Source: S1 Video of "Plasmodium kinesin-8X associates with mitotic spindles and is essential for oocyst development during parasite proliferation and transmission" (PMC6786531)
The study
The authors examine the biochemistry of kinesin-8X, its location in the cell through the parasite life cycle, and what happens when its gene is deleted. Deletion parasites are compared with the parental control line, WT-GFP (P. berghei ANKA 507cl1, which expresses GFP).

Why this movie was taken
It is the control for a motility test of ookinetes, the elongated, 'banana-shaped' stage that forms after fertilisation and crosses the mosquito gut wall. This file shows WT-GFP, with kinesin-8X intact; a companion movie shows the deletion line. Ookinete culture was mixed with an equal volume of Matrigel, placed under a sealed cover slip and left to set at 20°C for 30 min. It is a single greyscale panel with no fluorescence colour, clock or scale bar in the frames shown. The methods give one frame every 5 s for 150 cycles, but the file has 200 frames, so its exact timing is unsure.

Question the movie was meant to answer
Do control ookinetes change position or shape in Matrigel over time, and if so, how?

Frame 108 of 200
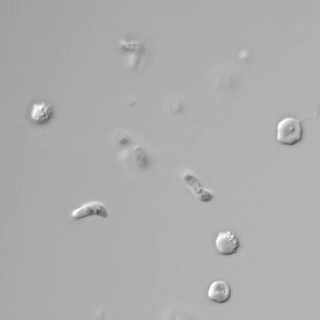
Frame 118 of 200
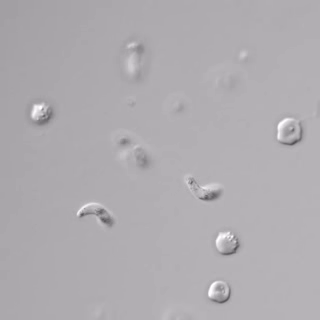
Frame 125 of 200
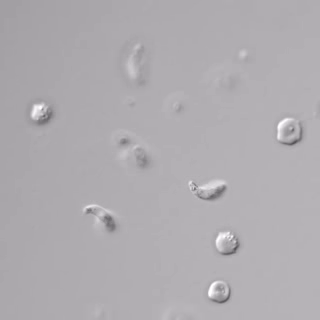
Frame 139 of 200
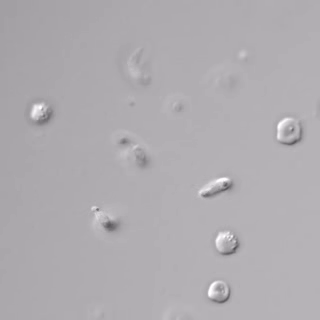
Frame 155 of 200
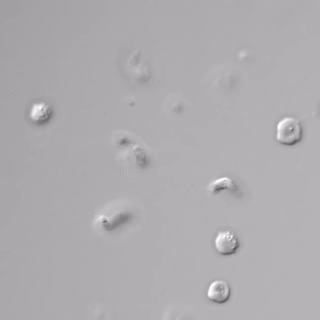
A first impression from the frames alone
Constrictions do not keep step with the rolling cycle: a new one forms early and at another roll phase. Seen: a waist is present by about frame 103 and the body clears it by about 131. Another is visible near 165-182, and a further one appears at the front around 184-188, only about 20 frames after the previous one was first seen. Cup-to-arch changes still recur near frames 83, 135 and 187. The waists therefore first show at different phases of the roll. Inference: a narrowing produced only by viewing angle should recur at a fixed phase, so this supports a real constriction formed by a process separable from rotation. It also departs from a simple rule of one ring per body length. Toxoplasma shows constrictions linked to gripping the matrix, but force cannot be seen here.

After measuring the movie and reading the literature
Gel-fixed waists; only one breaks the roll rhythm
A malaria ookinete corkscrewing through gel slides through narrow waists that stay almost still in the gel, but only one of five waist sites in this cell clearly appears at a different point of the roll, and the claim that it forms too early is not supported.

The decisive tests, 3D width and gel beads, cannot be made from this single-plane movie. The best substitute, a width kymograph, failed its control: it missed a notch plain by eye at 184-189. It did show that the mid-body loses contrast around all four arch-to-cup turns, which mimics a waist once per roll. That weakens my earlier mask evidence for C3 and especially C4.

What remains is narrower. The central ookinete rolls regularly, with curvature reversing arch-to-cup at 4, 53, 105, 164 and cup-to-arch at 26, 83, 137, 188; simulated marking error shifts most of these by under 2 frames. The reader's roll timing is right.

Two of five waist sites have a clear onset. C3 begins as a nub at the front tip at 97-101. C5 begins as a nub at 184-185; its notch moves back about 5 px over 187-191 while the tip travels about 18 px. The cell therefore slides through a nearly stationary narrowing. The left ookinete shows a waist too, and a deletion-line ookinete shows a similar neck, though at a bend. Fig S4C shows this same cell with a narrowed middle and later an apical nub, unremarked.

On phase, C3 appears 7 frames before an arch-to-cup turn and C5 4 frames before a cup-to-arch turn. That is near half a roll apart and is the one observation favouring the reader. But C1, C2, C3 and the left cell's waist share one phase, C4 is unclear, and only C5 differs. No onset was seen at 26, 83 or 137. C5 also follows a sharp turn in the path. One exception in five sites cannot establish a separate clock.

The 'early' claim is not supported. Frame 165 is when the front emerges from defocus; the tip had passed that site at about 132, so a tip-formed C4 would date to about 132-150. Spacing along the tip path is about 40-53 px against a 31-42 px projected body, so no ring is early in distance, although the C2 and C4 positions are uncertain.

Toxoplasma constrictions form at the tip, stay fixed in the matrix and vary in interval; that paper also cites stationary constrictions in ookinetes. The waists are thus a new case of a known kind. Only the ring-to-roll phase comparison was not found in print, and it rests on one event. Cause, grip and force are untested.

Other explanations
(a) Projection, defocus or low mid-body contrast in a bent, rolling cell. For: kymograph 'waists' at 4 of 4 arch-to-cup crossings; the deletion-line neck coincides with a bend. Against: tip nubs at 97-101 and 184-185, and the C5 notch at the opposite phase. About 60% for C4 as first described, 40% for C1 and C2, 20% for C3, 10% for C5. (b) Constrictions normally locked to the roll, with C5 displaced by the turn in the path. For: 3 of 5 sites plus the left cell share a phase. Against: C5 is almost half a roll away. About 45%. (c) Rings possible every half-turn. For: C5 and C3 both lie just before a crossing. Against: none at 26, 83 or 137 (3 of 4 cup-to-arch crossings empty). About 10%. (d) Ring cycle slightly shorter than the roll, so phase slips. For: tip-passage times of about 40, 92, 132, 177. Against: needs the uncertain C4. About 20%. (e) Passive squeezing through a pore at C5. For: pause at 180-184, then a burst to about 5 px/frame against about 1 typical. Against: no beads or force data to test it. About 25% for C5. These percentages concern different questions and need not sum to 100.

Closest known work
Nearest: PMC9839348 (opened by passages), Toxoplasma in 3D. Same: constrictions start apically, stay fixed in the matrix, travel front to back; 99 of 99 parasites formed at least one per body length; intervals vary (overlap, back-to-back, delay). It also cites stationary annular constrictions in ookinetes in mosquito midgut (Freyvogel 1966; Vlachou 2004; Zieler and Dvorak 2000; not opened). Left as new: ookinetes in Matrigel, and ring onset compared with roll phase, which I did not find in the passages read. PMC4286792 (passages): ookinete helix in Matrigel, period 1.6 min; no constriction passage returned. PMC7471008 (passages): recounts temporary ookinete constriction among microvilli. PMC8033522 (passages): ookinetes did not penetrate polyacrylamide gels. PMC11463423: no match for 'constriction'.

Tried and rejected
Whole-body segmentation and mask medial axes: halo, neighbours and defocus merge or split the body. Tip-to-tail width kymograph: missed the visible C5 notch, so its silence is not evidence, and its strong signals are largely contrast holes. Row-width minima for C5 at threshold 25: scattered. Codec jumps every 12 frames and gel drift set aside. Hand marks were made once; only simulated jitter was tested. Top ookinete too blurred. Deletion movie has large brightness jumps and a small body. Not possible here: 3D membrane imaging, gel beads, more cells with resolved onsets.

